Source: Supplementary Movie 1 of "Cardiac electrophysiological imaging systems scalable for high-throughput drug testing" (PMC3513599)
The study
The authors build low-cost optical systems to record membrane voltage and intracellular calcium from guinea pig hearts and ventricular tissue slices, and try them with the calcium channel blocker nifedipine.

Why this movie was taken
It shows the single-camera system on a whole, isolated, Langendorff-perfused heart in sinus rhythm (not paced), before any nifedipine. Blebbistatin was used to suppress contraction. Left panel, "1) Voltage": the voltage dye di-4-ANBDQPQ. Right panel, "2) Calcium": the calcium dye fura-4F. Both show the same heart; the paper describes the view as mostly left ventricle. One camera at 195 frames per second recorded the two dyes in alternate exposures, with interpolation. Colours (black, red, orange, yellow) are taken to be normalized fluorescence, spatially median filtered; there is no colour bar in the frames, and the paper does not state which way the colours run for each dye. No clock or scale bar is printed; the time between movie frames is not stated.

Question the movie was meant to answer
How do the voltage and calcium signals change over the heart surface, in space and time, during its own rhythm?

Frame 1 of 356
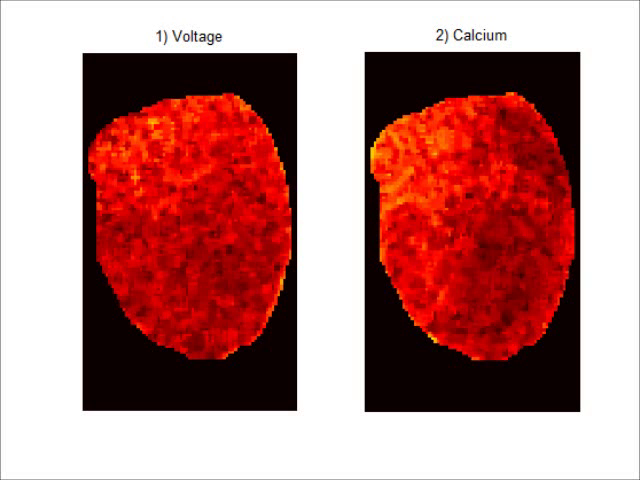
This is a whole guinea pig heart beating on its own sinus rhythm, perfused through its coronary arteries and seen mostly over the left ventricle, with the tapered apex opposite the broader base. Normally the sinus node's impulse crosses the AV node, runs down the His-Purkinje network and spreads from myocyte to myocyte through gap junctions. In each myocyte, sodium current drives the upstroke, then L-type calcium channels sustain the plateau and trigger ryanodine receptors to release calcium from the sarcoplasmic reticulum. SERCA and sodium-calcium exchange then clear it. Blebbistatin blocks myosin, so excitation and calcium cycling continue with little motion. The two dyes let us ask how calcium follows voltage across the epicardium, a baseline for later L-type block by nifedipine.

Right now the ventricle is probably between beats or near the end of recovery: most of it gives low, patchy voltage and calcium signals, with no sharp activation front. Both signals are stronger toward one side of the base, and calcium more distinctly so, grading down toward the opposite wall and apex. That could be residual calcium from staggered recovery, or uneven dye and normalization. Since the display's polarity is unstated, one frame cannot settle the phase.

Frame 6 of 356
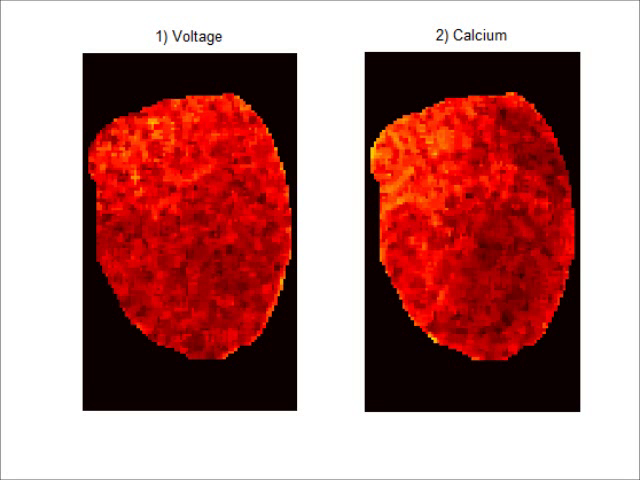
The heart gives us no new information over this interval, because both maps repeat the same recorded image down to the finest grain. The stillness therefore does not show that the myocytes are steady: a held image would look the same in diastole, in a plateau or during recovery. Nor does the unchanged calcium gradient at the base favour a fixed difference in dye over calcium still being cleared by SERCA and sodium-calcium exchange.

What the image holds is still compatible with diastole, when inward-rectifier potassium current keeps ventricular myocytes near rest until the next sinus impulse. No activation front is caught crossing the ventricle, but a single moment can easily fall between fronts.

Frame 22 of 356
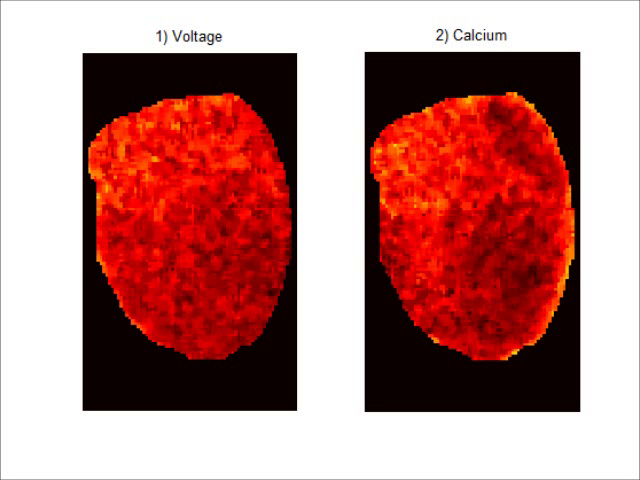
The ventricle still shows no activation, so its myocytes most likely remain in diastole, with inward-rectifier potassium current holding the membrane near rest. Four new images pass and ventricular voltage stays low, with no front crossing it. The whole basal end stands clearly higher in voltage than the rest of the heart, and that step does not move, so it is a steady regional difference rather than a spreading wave.

Calcium over the ventricle is also nearly flat. At the base it softens very slightly in the strong patch and rises slightly near the opposite wall. Clearance by SERCA should lower calcium, so changes in opposite directions on the two sides do not look like clearance.

The clearest change is at the margins: calcium strengthens along the wall opposite the basal patch and weakens along the other side, while voltage margins do the reverse. Such thin, opposed rims fit a small sideways shift of the heart, perhaps with one dye's display inverted. Since nothing has been excited, this is more likely passive movement of the perfused heart than contraction escaping blebbistatin.

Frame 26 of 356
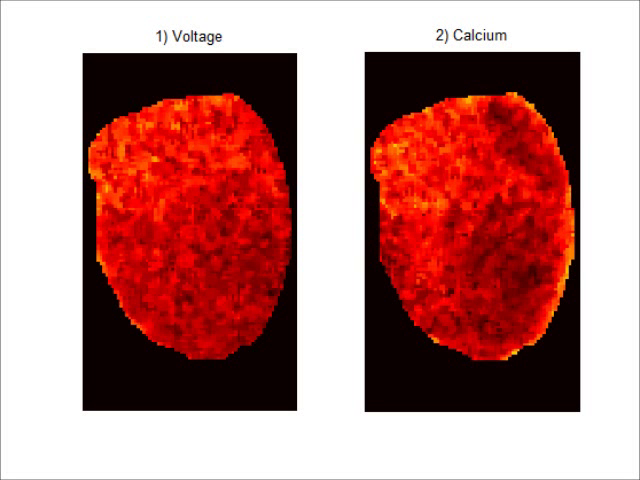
The heart shows no change in voltage or calcium over this interval, and even the fine grain is the same in both maps, so this is one recorded image held over several frames. Its stillness says nothing about the myocytes: they may be resting in diastole, but a held image would look just as steady during a plateau or recovery.

The held image does show how the two dyes compare. Voltage is higher over the whole basal end than over the apical half, on a scale much larger than the grain. Calcium shares that basal bias but is lowest along the opposite wall, so the two maps only partly match. Regional differences in recovery could contribute, as could uneven dye or normalization. A genuinely new image with a moving front is needed to separate these.

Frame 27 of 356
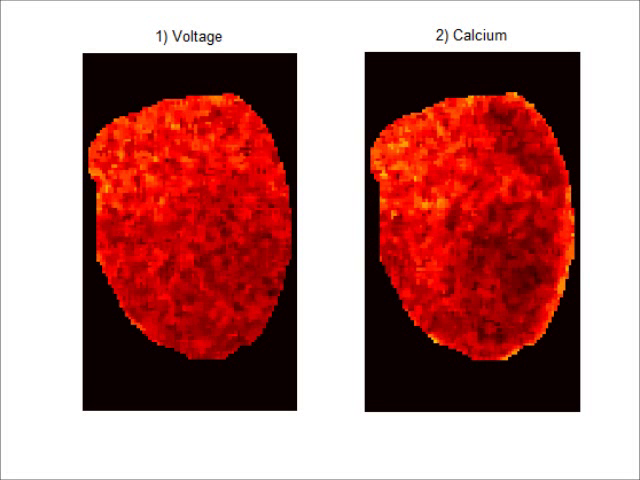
The ventricle still shows no activation, and this time the steadiness tells us a little about the myocytes, because one newly recorded image has arrived. Much of the grain carries over from the image before, so the recording is probably smoothed in time as well as interpolated, and successive images are not independent. Even so, if images are one camera exposure apart, about 5 ms, sodium-current upstrokes spreading through gap junctions should have begun to lift the voltage map. Instead, voltage keeps its shallow gradient, higher toward the base than the apex, so the membrane is probably resting in diastole or changing slowly.

Calcium also keeps its pattern, strong at one side of the base and low along the opposite wall, with changes no larger than the flicker and so no evidence of clearance by SERCA or sodium-calcium exchange. Uneven dye, normalization or staggered recovery could each produce these regional patterns, and one partly overlapping image cannot choose between them.

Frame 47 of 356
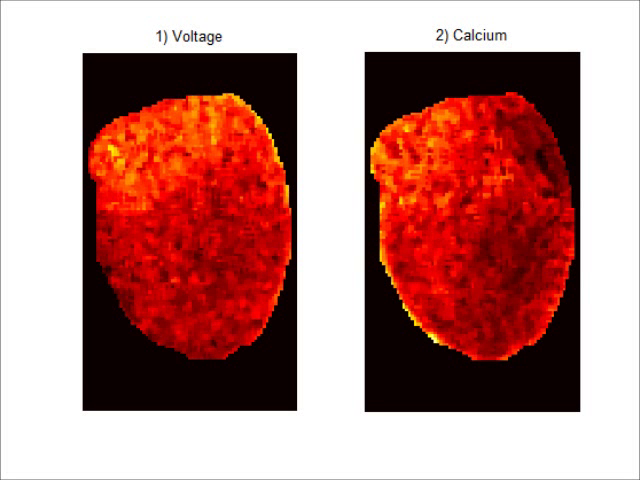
The basal end of the heart has begun to depolarize in voltage, and this tissue is probably atrial. Its signal climbs over the last two new images, already about a quarter of the way up in its middle part and less toward the opposite wall, while the ventricle beyond stays low and a fairly distinct border lies between them. Calcium shows no matching rise, as expected if L-type current has not yet triggered detectable release.

This does not look like ventricular activation. In most mammalian hearts, Purkinje-driven fronts reach the apical and mid-ventricular epicardium early and parts of the base late, whereas a sinus impulse must excite the atria first. Since polarity is unstated, staggered recovery or residual motion remain possible; further climbing in the same tissue, followed by calcium, would settle it.

The rims have reversed: calcium's fades along the opposite wall and strengthens along the basal-patch side, while voltage's margins do the opposite. The heart is probably shifting back, so calcium's slight loss at the base of the opposite wall need not mean SERCA clearance.

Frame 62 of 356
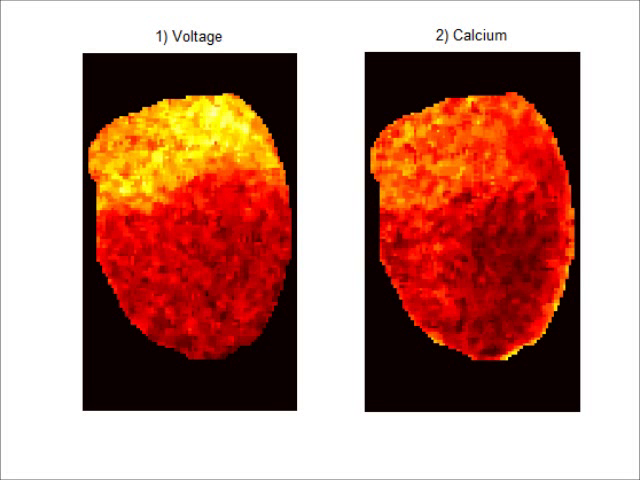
The atrial region is now activating while the ventricle stays quiet. Its voltage climbs steeply, reaching the opposite wall last by about one image, then stops at a sharp, stationary border. Such a border fits the atrioventricular groove, where fibrous tissue insulates atrial from ventricular myocytes. The rise that started at frame 47 has thus become a clear atrial depolarization, and staggered recovery or motion no longer explains it.

Calcium follows: by the latest image voltage has made most of its rise but calcium only about a third of its own. It starts slightly earlier on the basal-patch side than near the opposite wall, matching the voltage order, though by less than one image. That sequence fits L-type current triggering sarcoplasmic reticulum release, and suggests that stronger signal means depolarization and more calcium in both maps.

The ventricle shows no front, as expected while the impulse is delayed in the AV node, which is not visible here. Calcium's rim moves back toward the opposite wall, suggesting slight motion. Ventricular activation next would support this reading.

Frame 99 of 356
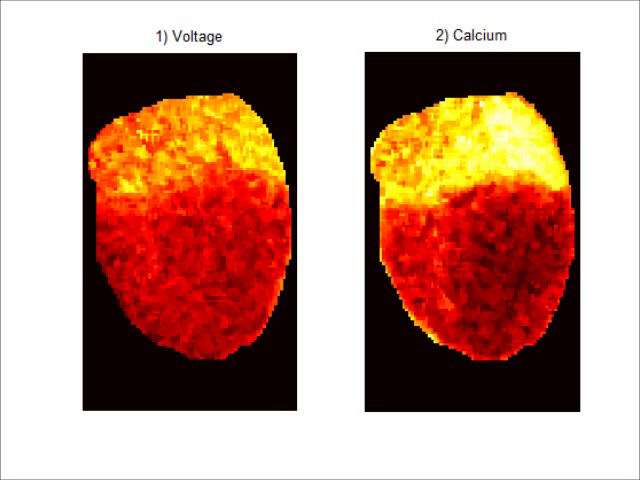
The atrial myocytes are now repolarizing while their calcium transient reaches its height, a lag expected once L-type current has triggered sarcoplasmic reticulum release. Atrial voltage first completes its rise at the opposite wall, then declines more slowly than it rose, beginning on the basal-patch side and lasting longest at the opposite wall. Recovery thus broadly repeats the activation order, as inactivating calcium current gives way to repolarizing potassium currents. Calcium climbs throughout most of the atrial region, becoming strongest at the opposite wall, though dye or normalization could affect that amplitude. SERCA and sodium-calcium exchange have not yet produced a clear regional fall.

The ventricle still shows no upstroke, and the boundary holds even beside fully activated tissue, strengthening the fibrous atrioventricular groove reading. Its impulse is probably still in the AV node, although block is not excluded. Calcium's bright rim switches away from the opposite wall while voltage's appears there, consistent with slight motion and one inverted display.

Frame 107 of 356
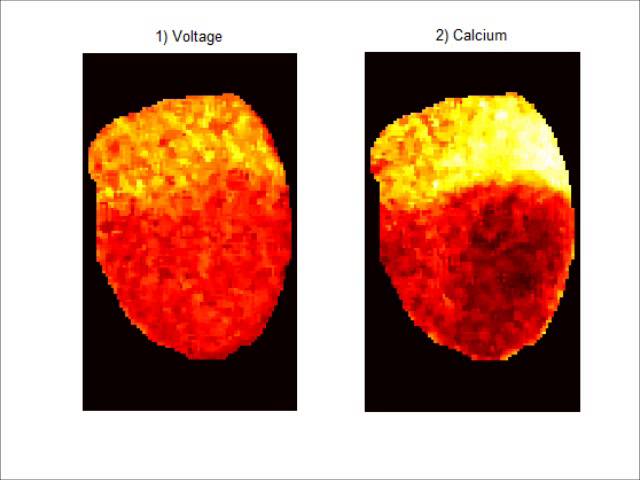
The ventricle is probably beginning to depolarize, as expected once the delayed impulse leaves the AV node and enters the His-Purkinje network. Its voltage rises over two new images to roughly a fifth of the way up, about ten images after the atrium was halfway through its own upstroke; that is some 50 ms if images are about 5 ms apart. The centre and apex climb together, with no front sweeping down from the atrial border. Such near-simultaneous onset fits Purkinje fibres exciting much of the wall from inside, and argues against atrial current leaking across the groove. Ventricular calcium stays low, consistent with L-type current not yet having triggered detectable release.

Atrial voltage also turns up again on the basal-patch side and in its middle, pausing the decline I described. Atrial myocytes should still be repolarizing, so this is more likely ventricular light reaching the same view: red-excited dyes such as di-4-ANBDQPQ report from deeper tissue than shorter-wavelength dyes (PMC7456775). A heart-wide motion artefact is not yet excluded, and the opposed rims have switched sides again. Atrial calcium shows no such upturn there and is still near its height. A steep ventricular voltage rise followed by calcium would confirm activation.

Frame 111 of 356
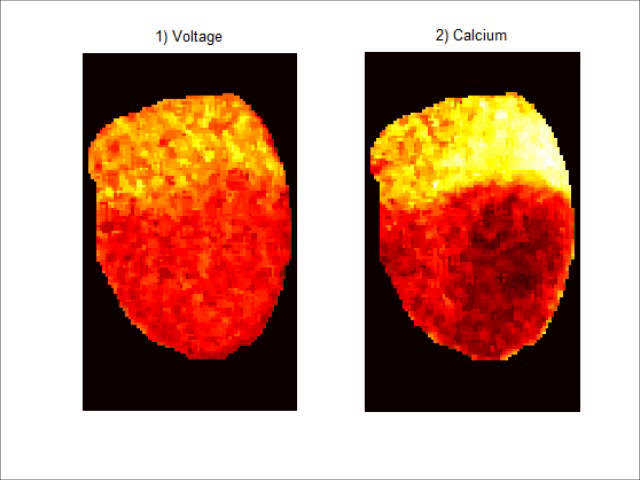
The heart shows no new change in voltage or calcium, and the fine grain is identical in both maps, so this is most likely the same recorded image held on screen. Its stillness therefore doesn't show that the ventricle's modest depolarization has stalled, or that atrial repolarization has paused.

The possible ventricular onset stays as uncertain as before. Ventricular voltage sits only slightly above its earlier level, and ventricular calcium remains low, lowest toward the opposite wall. That pairing would fit myocytes caught early in the upstroke, before L-type current has triggered detectable sarcoplasmic reticulum release, but a small motion or light artefact would look the same. Atrial calcium remains high beside this low ventricular calcium, with voltage divided at much the same border, as expected if the atrioventricular groove separates the two chambers. The next new image must show ventricular voltage climbing further to support activation.

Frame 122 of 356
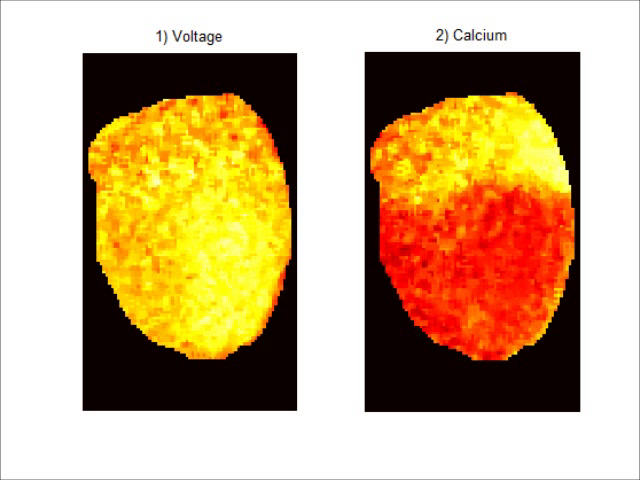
The ventricle is now clearly depolarizing, and its calcium release is beginning, which confirms the AV-conducted activation I suspected at frame 107. Voltage climbs steeply over three new images, leading in the centre and apical half toward the opposite wall, while the basal-patch side lags by only about one image. No front spreads from the atrial border, so Purkinje delivery from inside the wall remains the likely route. Interpolation and smoothing over successive images make the sodium-current upstroke look slower than it is.

Ventricular calcium starts later: it has made roughly a third of its rise where voltage is nearly complete, and less on the late basal-patch side, as expected if L-type current opens ryanodine receptors soon after each region depolarizes.

Atrial calcium meanwhile falls, now even at the opposite wall, probably through SERCA and sodium-calcium exchange. Atrial voltage does the opposite: it rises again in step with the ventricle, most near the border and on the basal-patch side and hardly at all far from it. With atrial calcium falling, a second atrial action potential is unlikely; ventricular light from beneath or beside the atrium probably adds to its voltage signal. The atrioventricular border therefore fades in voltage but persists in calcium, which also shows the ventricle's excitation-to-release delay.

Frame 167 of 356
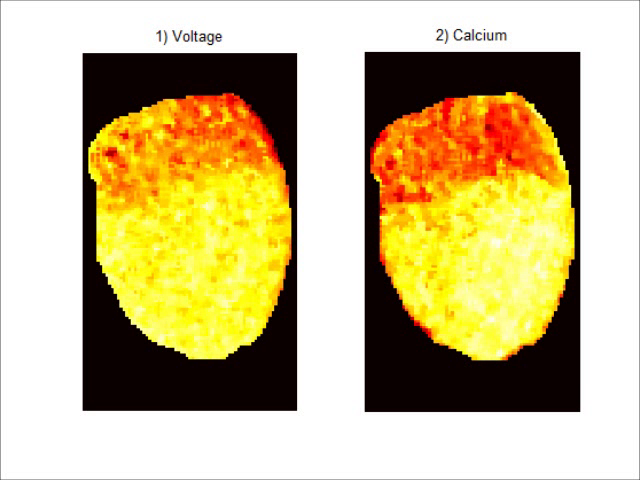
The ventricle is now in its action potential plateau with a full calcium transient. Ventricular voltage completes its rise first, with the basal-patch side catching up, then stays high with only slight softening. L-type calcium current probably sustains this against potassium currents; guinea pig ventricular myocytes lack a transient outward current and an early notch (PMC11773631).

Ventricular calcium passes half its rise nearly three images after voltage does, about 14 ms if images are 5 ms apart, and almost together across the wall. Fast sarcoplasmic reticulum release through ryanodine receptors fits this, with no broad clearance yet. Its display is strongest toward the opposite wall and apex, but each part of the heart seems to be scaled to its own range, with noisier areas compressed, so this need not mean more calcium there.

Atrial calcium falls well down its own range, probably through SERCA and sodium-calcium exchange. The calcium border fades, then returns reversed at nearly the same place, strongly supporting an insulating atrioventricular groove. Atrial voltage cannot be read as simple recovery: it slips toward the opposite wall but stays near its earlier peak on the basal-patch side, following the ventricular plateau. In isolated guinea pig tissue, atrial action potentials last about half as long as ventricular ones (PMC10650485), so this lingering signal is probably ventricular light.

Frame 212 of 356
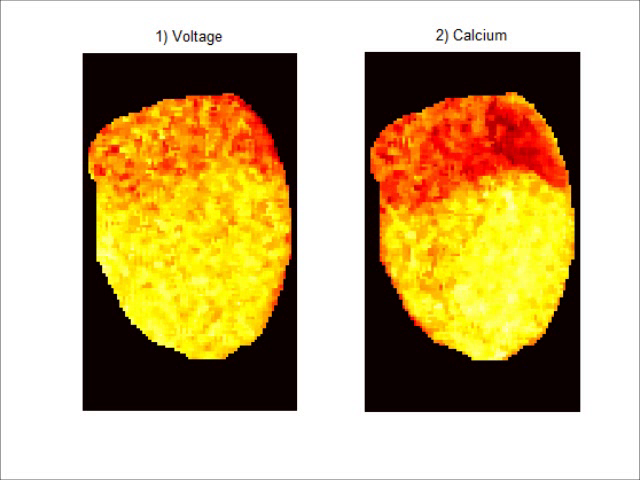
The ventricular myocytes remain in their plateau while their calcium transient begins a slow decline. Ventricular voltage softens gently everywhere, a little faster near the atrial border toward the opposite wall, but no repolarization front crosses the wall, as expected while L-type current wanes and potassium currents grow. Ventricular calcium eases from its peak, losing about an eighth to a sixth of its rise in every region. SERCA is probably starting to outpace release, while calcium-extruding sodium-calcium exchange may add inward current that supports the plateau. The basal-patch side looks lower and patchier, but mainly because its displayed range is smaller and noisier; in proportion it clears at about the same pace as the rest.

Atrial calcium keeps falling, most at the opposite wall, restoring the pre-beat gradient and favouring a regional difference in dye or normalization. Atrial voltage does not fall with it: it stays well above its pre-beat level and is nearly flat, apart from a dip and rebound on the basal-patch side that follows the alternating rims. Atrial myocytes have probably repolarized by now, with ventricular plateau light keeping the signal up and slight motion making it waver.

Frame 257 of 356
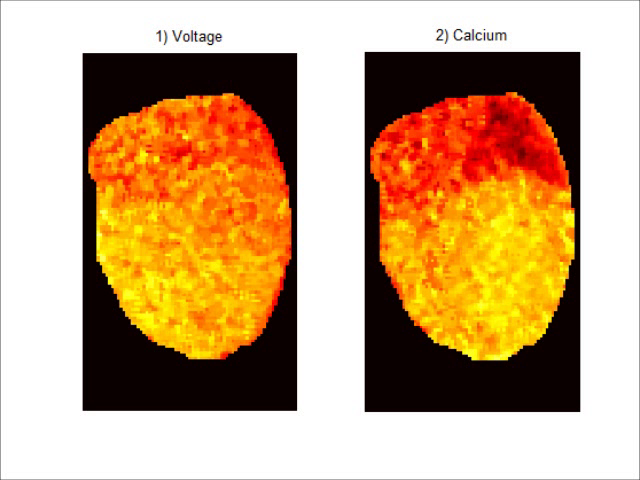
The ventricle is moving from plateau into repolarization while it clears calcium. Its voltage first eases almost everywhere, then by the latest image is halfway down near the atrial border toward the opposite wall but still about three-quarters up on the basal-patch side. Guinea pig myocytes have strong rapid and slow delayed-rectifier potassium currents, which probably now outweigh waning L-type current. The later-activated side stays depolarized longest, so recovery partly follows activation order. The opposed rims also switch sides again, so motion may exaggerate this gradient, though it extends well inside the margin.

Ventricular calcium falls more clearly than before, to about two-thirds of its peak rise and by a similar proportion in every region, despite the staggered voltage. SERCA is probably refilling the sarcoplasmic reticulum, while repolarization increasingly favours calcium extrusion by sodium-calcium exchange.

Atrial calcium slips toward its resting level. Atrial voltage also falls, but remains well above its pre-beat level. It declines alongside the ventricle, which fits residual ventricular light better than slow atrial recovery. The atrioventricular border blurs in voltage toward the opposite wall but persists in calcium.

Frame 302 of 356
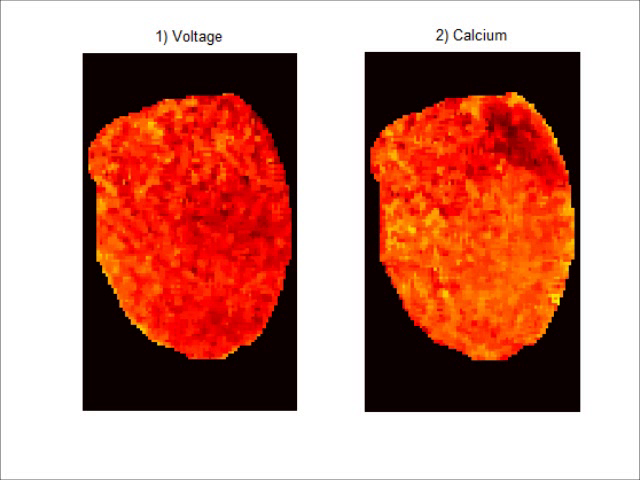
The ventricular myocytes have now largely repolarized, while their calcium is still being cleared. Voltage falls first toward the opposite wall near the atrial border, then in the centre and apex, and last along the basal-patch side, which still holds about a third of its rise. That gradient persists while the opposed rims switch sides twice, so motion is a weaker explanation than I allowed at frame 257. The basal-patch side is late in both activation and recovery, but recovery is spread over about five images and activation over about one. Activation order alone cannot give that spread, so local action potentials probably differ in duration, shortest near the border, although overlapping atrial light could contribute there. Delayed-rectifier potassium currents probably drive the decline, with inward-rectifier current completing it.

Ventricular calcium falls later and less completely: about two-fifths of its rise remains in most of the wall, at a similar proportion on both sides, staying above atrial calcium toward the opposite wall. SERCA and sodium-calcium exchange are expected to continue after repolarization.

Atrial voltage falls along with the ventricle while atrial calcium hardly changes. That supports ventricular light as the source of the atrium's long voltage tail. The voltage border vanishes as both chambers approach rest, but the calcium border persists toward the opposite wall.

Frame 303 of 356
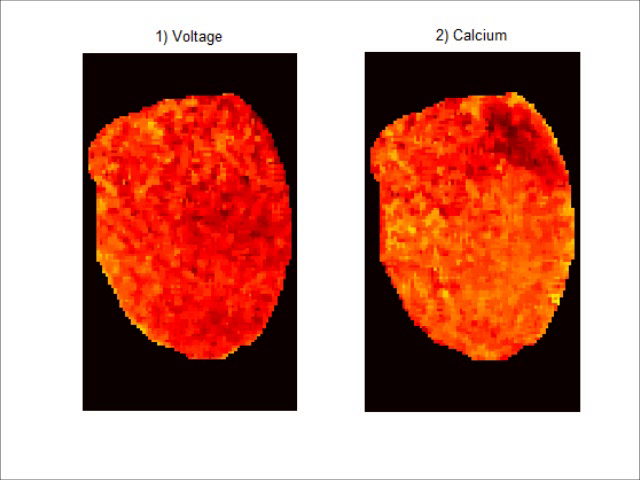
The heart shows no new change in voltage or calcium. The fine grain is identical in both maps, so this is most likely the same recorded image held on screen, and its stillness does not mean that ventricular repolarization or calcium clearance has paused.

The state it holds is still informative: ventricular voltage is low over most of the wall, lingering along the basal-patch side, while ventricular calcium remains raised. The two dyes are probably normalized separately, so their levels cannot be compared directly. The safer evidence is that ventricular calcium toward the opposite wall has not returned to its own low pre-beat level and still stands above the neighbouring atrium. That fits SERCA and sodium-calcium exchange finishing their work after potassium currents have brought the membrane near rest, although slow dye unbinding or baseline drift could prolong the signal. Later new images should show ventricular calcium falling further.

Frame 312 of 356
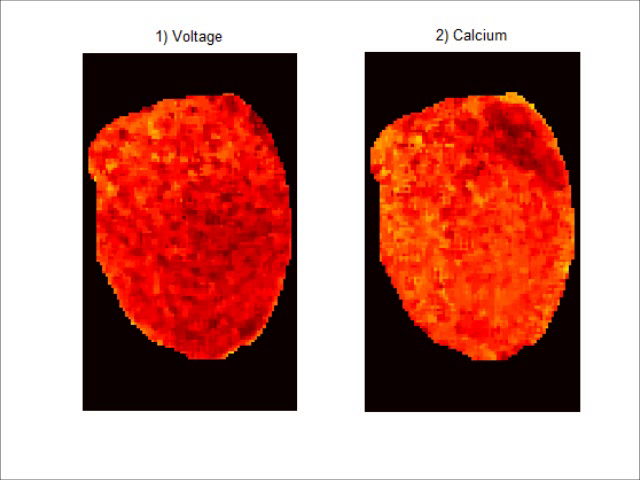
The ventricle is completing repolarization and continues to clear calcium, as I expected at frame 303. Over a few new images, its voltage slips further across the centre and apex. The late-recovering basal-patch side now fades too, leaving little more than its thin margin raised. Inward-rectifier potassium current probably dominates this last stage, pulling the myocytes back to rest.

Ventricular calcium falls modestly but broadly, including on the basal-patch side, yet stays above the low atrial area near the opposite wall. Continuing decline while voltage nears its floor fits ongoing SERCA uptake, with sodium-calcium exchange favoured by the negative membrane, though baseline drift could add to it.

The atrial region changes little, within the flicker, so the ventricle now sits slightly below it in voltage again, much as before the beat. That return favours uneven dye or normalization over staggered recovery as the source of the resting voltage gradient I noted at frame 26.

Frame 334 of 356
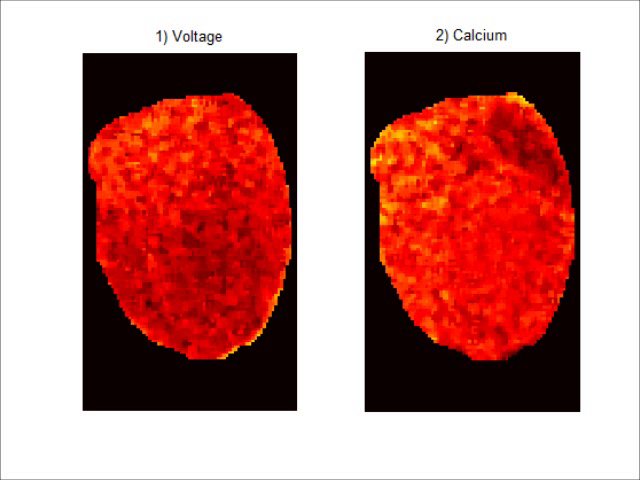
The ventricle reaches a resting-like state while its calcium keeps falling toward the diastolic level. Ventricular voltage drops further at first, now including the basal-patch side, then changes little over the last new images. My frame 312 view that it was already near its floor was slightly early. This levelling fits inward-rectifier potassium current holding the myocytes near rest.

Ventricular calcium falls across the centre and apex, more slowly in the latest images, as expected when SERCA and sodium-calcium exchange have less calcium left to remove. It still exceeds the low atrial area by the opposite wall, so clearance may be incomplete.

The atrium shows no new upstroke; it stands out in voltage again mainly because the ventricle has fallen below it. Atrial voltage by the opposite wall recovers from its dip as the opposed rims switch sides, and atrial calcium on the basal-patch side looks slightly stronger, so slight motion probably explains both better than a new sinus beat.

